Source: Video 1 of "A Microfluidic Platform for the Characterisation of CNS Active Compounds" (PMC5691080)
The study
The authors grow primary rat hippocampal cultures in two-chamber microfluidic devices, perfuse compounds through one chamber under computer control, and record calcium in both chambers at once. The chambers are fluidically isolated and linked by an array of microchannels (450 µm long).

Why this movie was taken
It accompanies the experiment in which glutamate (3 µM) is applied repeatedly to the perfused chamber only. Cells (10–14 days in vitro) are loaded with Fluo-4, a dye that brightens when intracellular calcium rises. Left panel: naïve chamber at left, perfused chamber at right, the zone between them marked by dashed lines; a label gives the glutamate perfusion number (1st in the first frame, 3rd in the last). Small coloured boxes mark selected cells, with enlarged insets: D (yellow, directly perfused) and I1–I3 (cyan, green, purple; naïve chamber). Right panel: normalised intensity of each cell against time, axis 0 to about 37 s. Images were acquired at 2 Hz; playback speed and scale are not stated.

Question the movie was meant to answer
Does calcium change in cells of the perfused and naïve chambers during each glutamate perfusion, and how do the chambers and repeats compare?

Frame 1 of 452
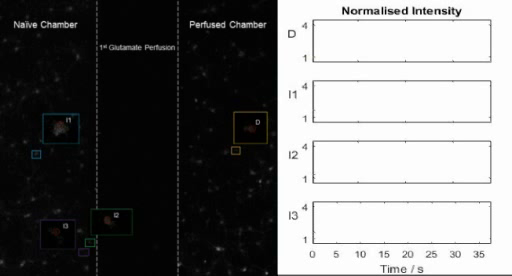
Two populations of rat hippocampal cells, cultured for 10–14 days, sit in fluidically isolated chambers. Neurons at this age generally have synapses, and their axons can grow through microchannels like these 450 µm ones, so the naïve cells can probably receive synaptic input from the perfused side without meeting the drug. Such cultures usually also contain astrocytes, and Fluo-4 loads both cell types.

In the perfused chamber, 3 µM glutamate should open AMPA and NMDA receptors, depolarise neurons and admit calcium through NMDA receptors and voltage-gated channels; metabotropic receptors could add release from stores. If those neurons fire, their axons could release glutamate onto naïve cells, whose calcium would then rise second-hand. The experiment asks whether D responds, whether I1–I3 follow, and whether repeated doses give the same result.

At the start of the first perfusion run, both populations look close to rest: most cell bodies hold only faint Fluo-4 signal, with a few brighter ones in each chamber that may be active, more heavily loaded or unhealthy. The zone between them is dark, so any axons there are too thin or dim to see. No trace has begun, so a single frame cannot exclude spontaneous activity.

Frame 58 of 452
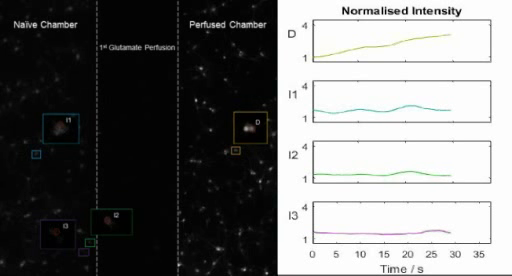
Glutamate is loading the perfused cells with calcium while the naïve population stays near rest. Most perfused cell bodies brighten, typically reaching half their rise by about 6 s, and Fluo-4 reveals their branching processes, so calcium rises in neurites as well as somata, as expected where AMPA and NMDA receptors line dendrites. The population peaks near 10 s and then many cells dim, probably through receptor desensitisation, calcium extrusion or falling glutamate. D belongs to a sustained minority: it climbs slowly, pauses at 11–16 s and reaches about 3.1 by 29 s, suggesting entry that outpaces clearance, or a slower metabotropic, perhaps glial, response.

In the naïve chamber few cells change. I1 and I2 show small, reversible rises together near 20 s, and I3 a fainter one near 26 s. Their shared timing hints at common synaptic input, and diffusion across 450 µm would take minutes. But I1 already fluctuated around 10 s, so spontaneous activity remains possible and transmission from the perfused side is unproven.

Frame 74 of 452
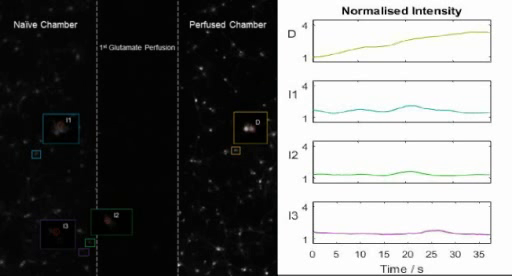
D reaches a balance between calcium entry and removal: its climb slows, then flattens at roughly 3.3 times baseline from about 33 s until the run ends near 37 s. Pumps and exchangers (PMCA, the sodium–calcium exchanger, SERCA) work harder as calcium rises, so they have probably caught up with a continuing influx. Because D does not fall, glutamate or a slow downstream process is probably still driving it; dye saturation is possible but less likely at a threefold rise. Recovery lies outside this run.

The naïve cells have cleared their small calcium loads. I1 settles by about 33 s, and I2 and I3 lie flat near their pre-transient levels. They go quiet while D stays high, which argues against glutamate leaking across, since a leak should produce a growing, lasting rise. Brief bursts of synaptic input would fit, but so would spontaneous firing; repeat perfusions can test whether the timing recurs.

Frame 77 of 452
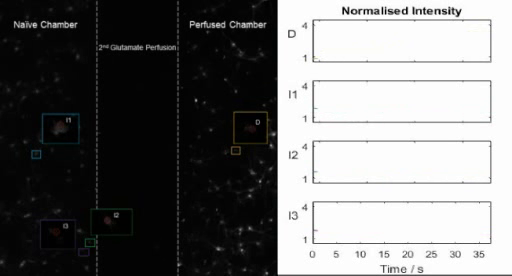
Between the two runs, D has cleared the calcium it gained. It ended the first perfusion near 3.3 times baseline and opens the second at about 1, with its Fluo-4 signal dim again. The movie cuts across this recovery, so its speed is unknown, but D's pumps and exchangers could evidently restore rest, probably once glutamate was washed away. That makes the earlier plateau look like a reversible, driven response rather than lasting calcium overload or injury.

Other perfused cells are not at rest: several cell bodies and branching processes are already bright as this run begins, unlike the mostly faint start of the first. Glutamate may have reached them already, or they may be firing spontaneously or still recovering.

The curves of I1–I3 start higher than in the first run, at roughly 1.7–1.85. Their cell bodies, however, are no brighter than at the first run's start, so the offset probably comes from how each run was normalised and not from raised resting calcium.

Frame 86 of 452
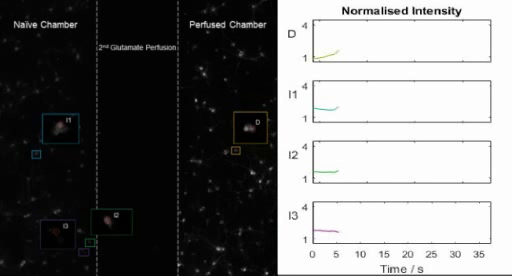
Glutamate is probably reaching D again, and D is taking up calcium for a second time. Its curve creeps up from about 1 over the first 4 s, and its enlarged cell body brightens slightly, as expected if AMPA and NMDA current is building while the cell is still below firing threshold. Many other perfused cell bodies and processes brighten over the same seconds.

At about 4–4.5 s the picture then changes too abruptly to be read as physiology. D and the cell touching it more than double in brightness within one frame, I1 and I2 jump, and almost half of the other perfused cells dim in the next frame as their fine processes vanish. In the first run these cells took more than 10 s to dim. Processes across a whole chamber would hardly lose their calcium together in half a second, so a break in the image sequence is the likelier explanation.

The upturns of D, I1 and I2 at about 5 s coincide with this break. They therefore cannot yet show that the naïve cells respond together with D. I3 keeps edging down.

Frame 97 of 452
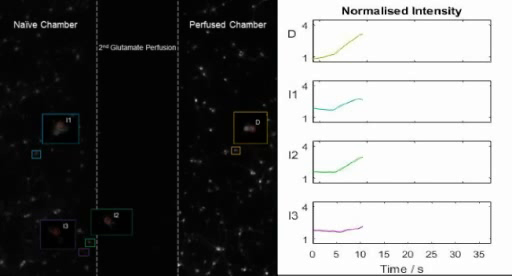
The curves suggest that the naïve cells gain calcium alongside D, but the cells in the images do not climb in that way. D's curve rises steadily from about 5 s to just over 3 at 10 s, I1 and I2 reach about 2.8 and 3, and I3 about 2.1. In the enlarged views D and I2 step up at once near 4–4.5 s and stay high, while I1 jumps and then declines. A steady ramp from a sudden step is what averaging over the preceding few seconds would produce, so these slopes do not measure calcium entry.

The step is also short-lived. By about 10 s the enlarged I2 has dropped back to its starting brightness within one frame and D and its neighbour have lost about a quarter of theirs, far faster than either cell clears calcium elsewhere. The other perfused cells meanwhile only drift slowly downward.

An episode with two abrupt edges, affecting both chambers, fits images placed out of order better than a burst carried through the microchannel axons. Transmission and leakage are both left untested by it.

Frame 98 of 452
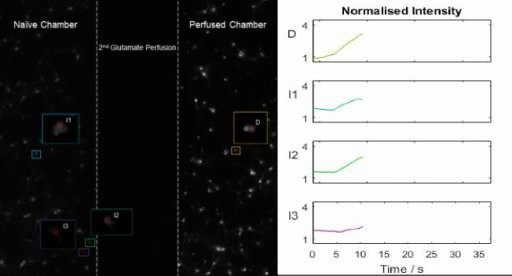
The perfused cells do not show a believable burst here; the abrupt change at 4.5 s is being undone. Within one frame about 40% of the measured perfused cells brighten, largely those that had dimmed together some 6 s before, and thin processes between some of them become easier to see again. A network burst could raise calcium in many neurons at once, but it would not be expected to reverse an equally abrupt earlier dimming.

The naïve cells show no comparable jump, and D's small box in the chamber barely changes. Taken together, the two edges enclose 12 frames that do not join smoothly to the images on either side. The images resume at about 10.5 s with perfused cells near the brightness they had at 4 s and with D already loaded, so D's real climb probably happened in the hidden interval between.

This step should not be counted as synchronous firing or as a second action of glutamate.

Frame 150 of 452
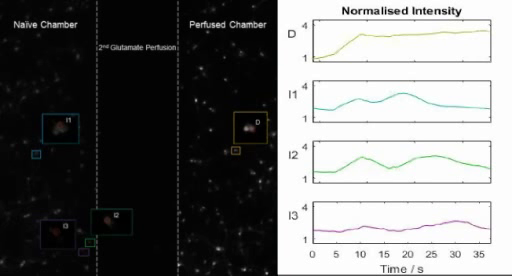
D holds a high calcium load while the naïve cells show one believable response, arriving one cell after another. The images shown at 4.5–10 s match, frame by frame and in the same order, those at about 17–22 s of this run, so that block is almost certainly misplaced. The curves include it and average several seconds, so the shared naïve wave peaking at 9–11 s, and D's smooth climb to 3, should not be read as physiology.

Outside the block, D brightens at some point between 4 and 11 s and stays high, its curve creeping to about 3.5, probably with glutamate-driven entry slightly exceeding extrusion. The enlarged I1 then rises at about 12–14.5 s, I2 at 14.5–15.5 s and I3 at 18.5 s; all later fall, and their curves end at about 1.9–2. Lags of seconds are far too long for single synapses, so local bursting, slow recruitment or glial signalling may carry the sequence.

Many other perfused cells dim over the same period. Recovery again argues against a leak.

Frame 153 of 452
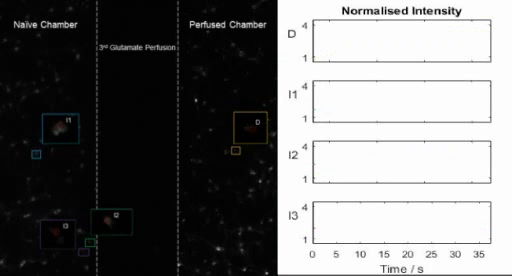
D has emptied its calcium load a second time: it ended the second perfusion near 3.5 times baseline and opens the third dim. The movie again cuts out the recovery, so its speed is hidden. Two full returns strengthen the view that D's long plateau is a driven state that its pumps and exchangers can reverse, probably once glutamate is washed out, with no sign of cumulative overload.

Most other perfused cell bodies have also dimmed, but some stay bright, and fine branching processes stand out in the part of the chamber opposite I2 and I3. Similar bright processes opened the second run, so these cells may be spontaneously active, slow to recover or already meeting glutamate.

I2 alone among the traced naïve cells is still visibly brighter than at the start of the second run, so it has probably not finished clearing its last response or is still firing. I1 and I3 look as they did at rest. Any transmitted response must now appear as a timed rise above these levels.

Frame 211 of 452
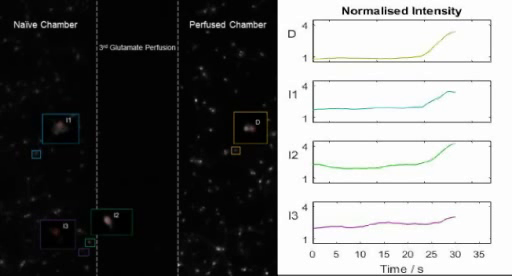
The naïve cells again load calcium after D does, which gives the clearest case so far for coupling between chambers. D stays near 1 for about 20 s. Its enlarged cell body then brightens from about 20 s and is half-way up by 23 s, and many other perfused cells follow. I1 jumps at 24 s, while I2 begins at about 22–23 s and steepens at 25–27 s; I3 rises at about 25.5 s. In the second run I1 also rose after D had loaded. Perfused neurons may therefore recruit the naïve ones through axons, although the lag of seconds is far longer than axonal conduction and a spontaneous burst spanning both chambers remains possible. The late start may reflect later glutamate arrival or where the recording begins.

I2's curve exceeds 4 and I3's reaches about 3, their highest yet, while I1 peaks near 3.5 and begins to fall. I3 had already risen modestly at 10–15 s and I2 at 14–16 s with D quiet, so naïve cells also have independent activity.

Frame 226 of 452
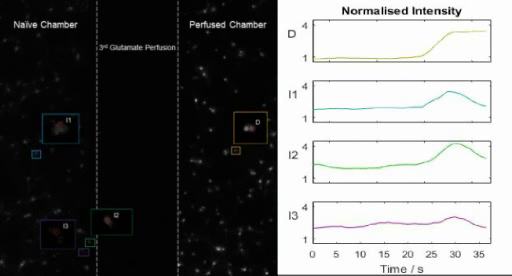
The naïve cells stop loading calcium and clear it while D stays high, so the input reaching them is probably brief even though D's response persists. D levels off near 3.4 at about 30 s and holds. On the curves I1 peaks at about 28.5 s, I2 and I3 near 30 s, and all then fall over the next 6–8 s; because these curves average the preceding seconds, the cells themselves clear somewhat faster, I1 losing most of its gain between 29 and 33 s. I1 returns almost to its pre-rise level of 2, I3 drops slightly below its own, and I2 is still clearing at about 3.

The naïve cells therefore follow D's rise and not its level, as if perfused neurons fire hard at the onset and then quieten, perhaps through depolarisation block, receptor desensitisation or synaptic depression. Inhibition within the naïve chamber could also end the burst.

D's normalised plateau is similar in all three runs, whereas the naïve responses vary. Their recovery again argues against a leak, but without blocking firing or synapses, transmission remains an inference.

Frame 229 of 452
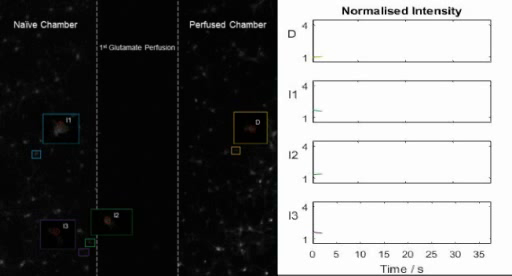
The movie has returned to the first perfusion, so D's drop from about 3.4 to 1 is an edit to an earlier recording. It is not recovery from the third dose or evidence of a fourth, and anything repeated from here is not an independent replicate.

In the first run's opening 2 s, perfused cells start to differ: several cell bodies and branching processes become brighter, mostly in the part of the chamber opposite I2 and I3, while D stays flat at 1. Glutamate may reach those cells first, or they may be more excitable. Because they brighten this soon, the bright processes at the start of the second run were a weaker sign of carry-over than I suggested.

I1–I3 are flat or drifting slightly down at about 1.4–1.7, with no transmitted response yet. Their curves began the third run higher, at 1.8–2.3, but in the images only I2 was brighter then; I1, I3 and the naïve chamber as a whole were not. A general rise in naïve resting calcium over the repeats is therefore unlikely, and per-run normalisation is the simpler explanation.

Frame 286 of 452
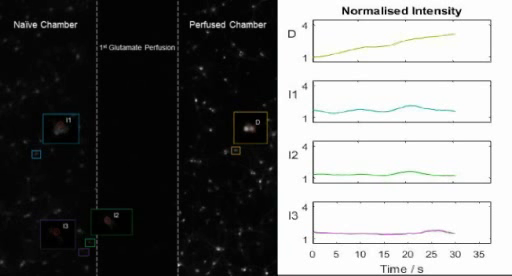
Replayed, the first perfusion links the naïve cells more closely to D's changes than I had recognised. D gains calcium in two climbs, at about 4–11 s and 16–21 s, with a pause between, then slows to about 3.2 by 30 s. I1 rises weakly during the first climb, slips during the pause, and rises again with I2 during the second; both then clear as D slows. I treated I1's bump near 10 s as a sign of spontaneous activity, but it coincides with D's first climb, so shared drive is also plausible. I3's small rise at 23–27 s fits less well.

The perfused population complicates this: cell bodies and processes are brightest together at about 10 s, and about half are clearly dimmer by 16 s, before I1 and I2 peak. Overall perfused calcium therefore predicts naïve activity poorly; perhaps only some perfused neurons send axons across. This is the same recording, so the match adds detail, not a replicate.

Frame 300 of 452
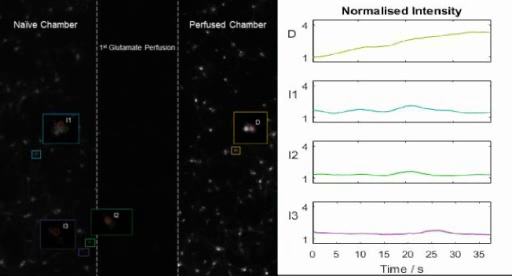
D reaches its plateau while the naïve cells finish clearing their calcium. As this is the replayed first run, it adds detail, not a replicate. D creeps up until about 33 s, then holds near 3.3, with entry and removal balanced. I1 slips to about 1.5 and I2 and I3 stay flat at roughly 1.4, so D's sustained calcium does not visibly keep them active.

I1 clears in two steps: its fall stalls at about 26–29 s, around I3's small peak, then resumes. A weak input shared within the naïve chamber could cause both, but the stall is too small to rule out chance.

I1 and I3 end slightly below where they began, and I2 close to its start. The first dose therefore leaves no lasting calcium load in these cells within this run.

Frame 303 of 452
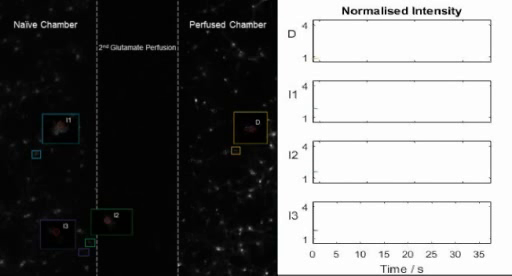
D and the cell beside it have both cleared their calcium between runs, so recovery after the first dose was not peculiar to D. Their Fluo-4 signal is bright at the end of the first perfusion and dim at the start of the second, with D back near 1. The movie has skipped to a replay of the second run, so the abrupt drop is an edit that hides the real rate of extrusion, and nothing here is a new replicate.

The naïve curves step the other way across the unrecorded gap, from about 1.4–1.5 to 1.7–1.85, but the naïve cell bodies do not brighten with them: I1 changes by only a few per cent and I2 and I3 are slightly dimmer. The offset is therefore probably in the normalisation, and gives no evidence that the naïve network became more active. Several perfused cell bodies and branching processes are already bright within the first second, while D remains quiet, so cells in that chamber recover or respond on different schedules.

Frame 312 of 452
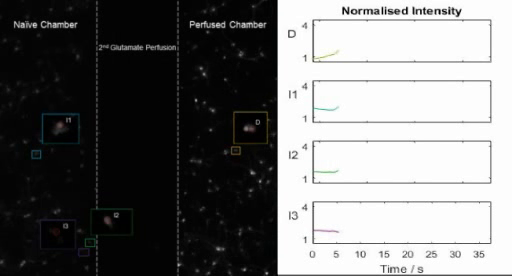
D takes up calcium slowly at first. Its Fluo-4 signal ramps gently over the first 4 s while many perfused cell bodies and processes brighten, as expected if receptor current is building before strong firing.

The jump that follows, near 4–4.5 s, is the start of the misplaced images from later in this run. It recurs here exactly as in the first showing: D and the cell touching it more than double, I1 and I2 step up, and almost half of the other perfused cells dim with their fine processes. Recurrence in the replay means it is part of the assembled recording and not a playback glitch, but it still does not show that cells fired together, and the near-simultaneous upturn of D, I1 and I2 is no evidence for transmitted spikes.

Until then I1–I3 stay flat or drift down during D's slow ramp, so a modest early calcium rise in the perfused population is not enough to recruit them visibly. This is the replayed second run, not a replicate.

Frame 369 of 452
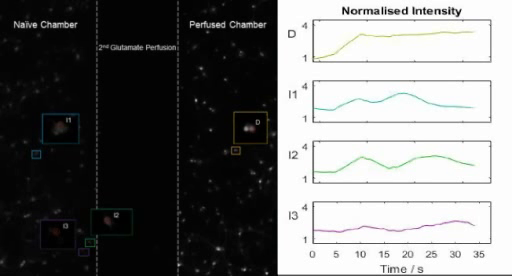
The naïve cells load calcium one after another once D is already high. After the misplaced images end at about 10 s, D's cell body soon reaches its plateau, while many other perfused cells dim over the following seconds. The enlarged I1 then climbs at about 12–14.5 s, I2 at 14.5–15.5 s and I3 at 18.5 s, and they turn down in the same order. What I called a second wave is thus the only reliable naïve response in this run. The curves seem to show reloading only because the misplaced images repeat a stretch of this response near 4.5–10 s.

The order runs from I1, far from the channels, to I2 and I3 beside them, opposite to a leak. If the dark zone is 450 µm wide, I1 and I2 are over 500 µm apart, and a lag of 1–2 s implies at least 250 µm/s, far above cultured astrocyte waves of about 9–23 µm/s [PMC5640625], so neuronal recruitment fits better there. The later step to nearby I3 is slow enough for either. Unseen perfused axons could start the sequence, and this replay is no replicate.

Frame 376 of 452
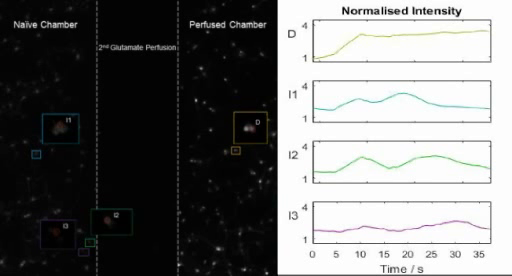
The naïve cells finish clearing their calcium while D stays high near 3.5, so the perfused cell's steady load does not trigger another naïve response within this run. From 34 to 37 s, I1 barely changes, I2 keeps sinking and I3's steep fall slows, leaving all three near 1.9–2.

They recover in the order they rose: I1 had largely cleared by about 26 s, while I3 was still rising. A single chamber-wide stop signal, such as one inhibitory volley, should have ended them together, so the response probably dies out locally, perhaps through synaptic depression or spike adaptation.

I2 clears the most gradually, taking about 11 s to shed one unit on its curve. Some calcium entry from tapering firing probably continues during that fall, although slow extrusion, store release or the averaging of the curve could also stretch it. This remains the replayed second run, not a replicate.

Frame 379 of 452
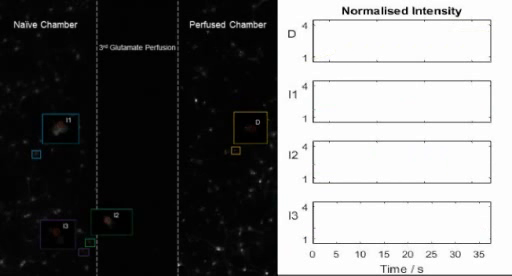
Across the unrecorded gap, the perfused cells have lost most of their glutamate-evoked calcium while the naïve cells hardly change. The movie has skipped to a replay of the third run, before any trace is drawn. D and the cell touching it go from bright to dim together, as they did after the first dose. Many other perfused cell bodies dim too, probably because washout removed the glutamate that drove them and their pumps then restored rest.

I1 and I3 had already returned close to rest by the end of the second run, so their sameness says little. I2 is the exception: it is still brighter than at the second run's start on both sides of the cut. That residual calcium does not seem to need a loaded D, and background firing or slow clearance would fit, although I2 could have fallen and risen again unseen. A few perfused cells stay bright on both sides of the gap and may be spontaneously active, slow to recover or unhealthy.

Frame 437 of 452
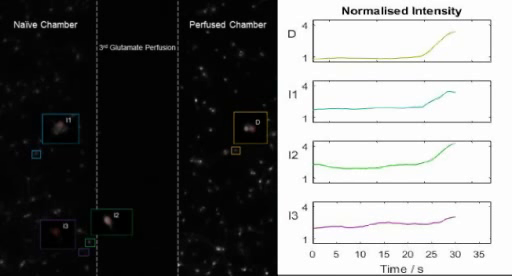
D's quiet first 20 s show that naïve cells near the channels can load calcium without it. I3 climbs from about 2.1 to 2.5 at 10–15 s, then I2 recovers from 1.9 to 2.3 at 14–20 s, while distant I1 barely moves. That fits weak local firing or reverberation, though other perfused cells could drive it. I3 leads I2 here, the reverse of the second run, so activity probably has no fixed route.

The later rise is larger and shared, and D goes first. Its enlarged cell body starts to brighten at about 20 s and is half-way up by 23 s, with the cell touching it and then many other perfused cells. I2 begins at about 22–23 s, I1 jumps in one step at 24 s, and I3 follows near 25.5 s. The curves hide part of this lead because they average the preceding seconds. I1's sharp onset suggests a sudden burst recruited once perfused cells were already loading; D itself need not be the trigger, and a network-wide event remains possible. This is the replayed third run, not a replicate.

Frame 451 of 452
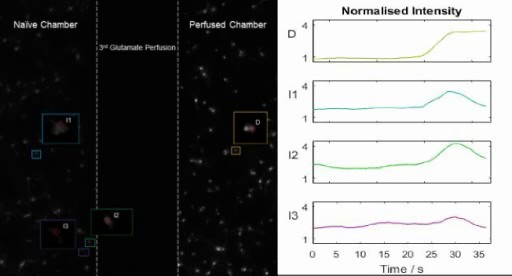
The naïve network shuts down as a group while D's calcium entry and removal balance near 3.4. On the curves I1 peaks at about 28.5 s, I2 and I3 near 30 s, and all three then clear together, unlike the staggered response of the second run. A shared stop signal or loss of common drive fits here, and none of the three reloads before the run ends.

I3 sinks to about 2.1, below its pre-burst 2.4 and near its starting level, so the burst probably also silenced its earlier background activity, as spike adaptation or synaptic depression would. I2 sheds about 1.3 units in 6–7 s, faster than its gradual fall in the second run, so its extrusion is not exhausted; it ends high, near 3, mainly because it peaked highest.

Other perfused cells mostly hold or keep gaining calcium in these last seconds, and very few dim. Their sustained load, like D's, does not keep the naïve cells active. This replay adds no replicate, and axonal transmission remains unproven.

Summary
Glutamate on the perfused chamber probably opens AMPA and NMDA receptors, loading those cells with calcium. Their firing could excite naïve cells through axons in the microchannels, though no axon is visible. In the first run most perfused cells brightened and peaked near 10 s; D climbed in two steps (4–11 s and 16–21 s) and levelled near 3.3 by 33 s, while I1 and I2 rose slightly near 20 s and I3 near 26 s. In the second, D loaded between 4 and 11 s; I1, I2 and I3 then rose in turn at about 12–14.5, 15 and 18.5 s and cleared. The images at 4.5–10 s of that run (frames 86–97) match those at about 17–22 s and are almost certainly misplaced, so the naïve peaks at 9–11 s on the curves are not reliable. In the third, D stayed quiet for 20 s and then climbed; I2 started at 22–23 s, I1 at 24 s and I3 at 25.5 s, and all cleared while D stayed high. D was back near 1 when the second and third runs began, although recovery was unrecorded. Frames from 227 replay the same three runs.

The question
Partly. Calcium rises in D and in I1–I3 during every run (frames 74, 150, 226). D's curve reaches a sustained 3.3–3.5 each time, with variable onset, but its enlarged cell is dimmer on each later plateau, so the equality may owe something to per-run normalisation. Naïve responses are transient and unequal: small in the first run, larger in the second, and highest for I2 in the third. I1 rises a few seconds after D loads in the third run (frames 194–201), and also after D in the second, which supports coupling without proving it. Recovery argues against leakage. I1–I3 are selected cells: few other visible naïve cells brightened clearly. Glutamate arrival is unmarked, there is no drug-free or blocked control, and the curves average several seconds.

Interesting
First, the naïve cells rose one after another in the second run, starting with I1, far from the channels (frames 98–150). The order is opposite to a leak, and I1 to I2 is too fast for a typical astrocyte wave, so recruitment within the naïve network is plausible; moderately sure it is not leakage, unsure it is local. Silencing perfused cells with TTX once D has loaded, with faster imaging and unaveraged traces, would test it.

Second, D stays loaded while naïve cells fall quiet (frames 226, 451). Sustained receptor-driven entry with reduced spiking, perhaps depolarisation block, would explain this. The dissociation is clear in D, but its cause is a guess; many perfused cells dim in the first two runs and few in the third. Patch recording from D-like cells during imaging, with AP5 added during the plateau, would help.

Third, D leads the naïve cells by seconds in the third run (frames 194–204), far longer than axonal conduction. Slow build-up of perfused firing to a threshold could explain it, as could a separate naïve burst; low to moderate confidence. Recording many repeats with marked glutamate arrival, mock perfusions and synaptic blockers in the naïve chamber would decide.

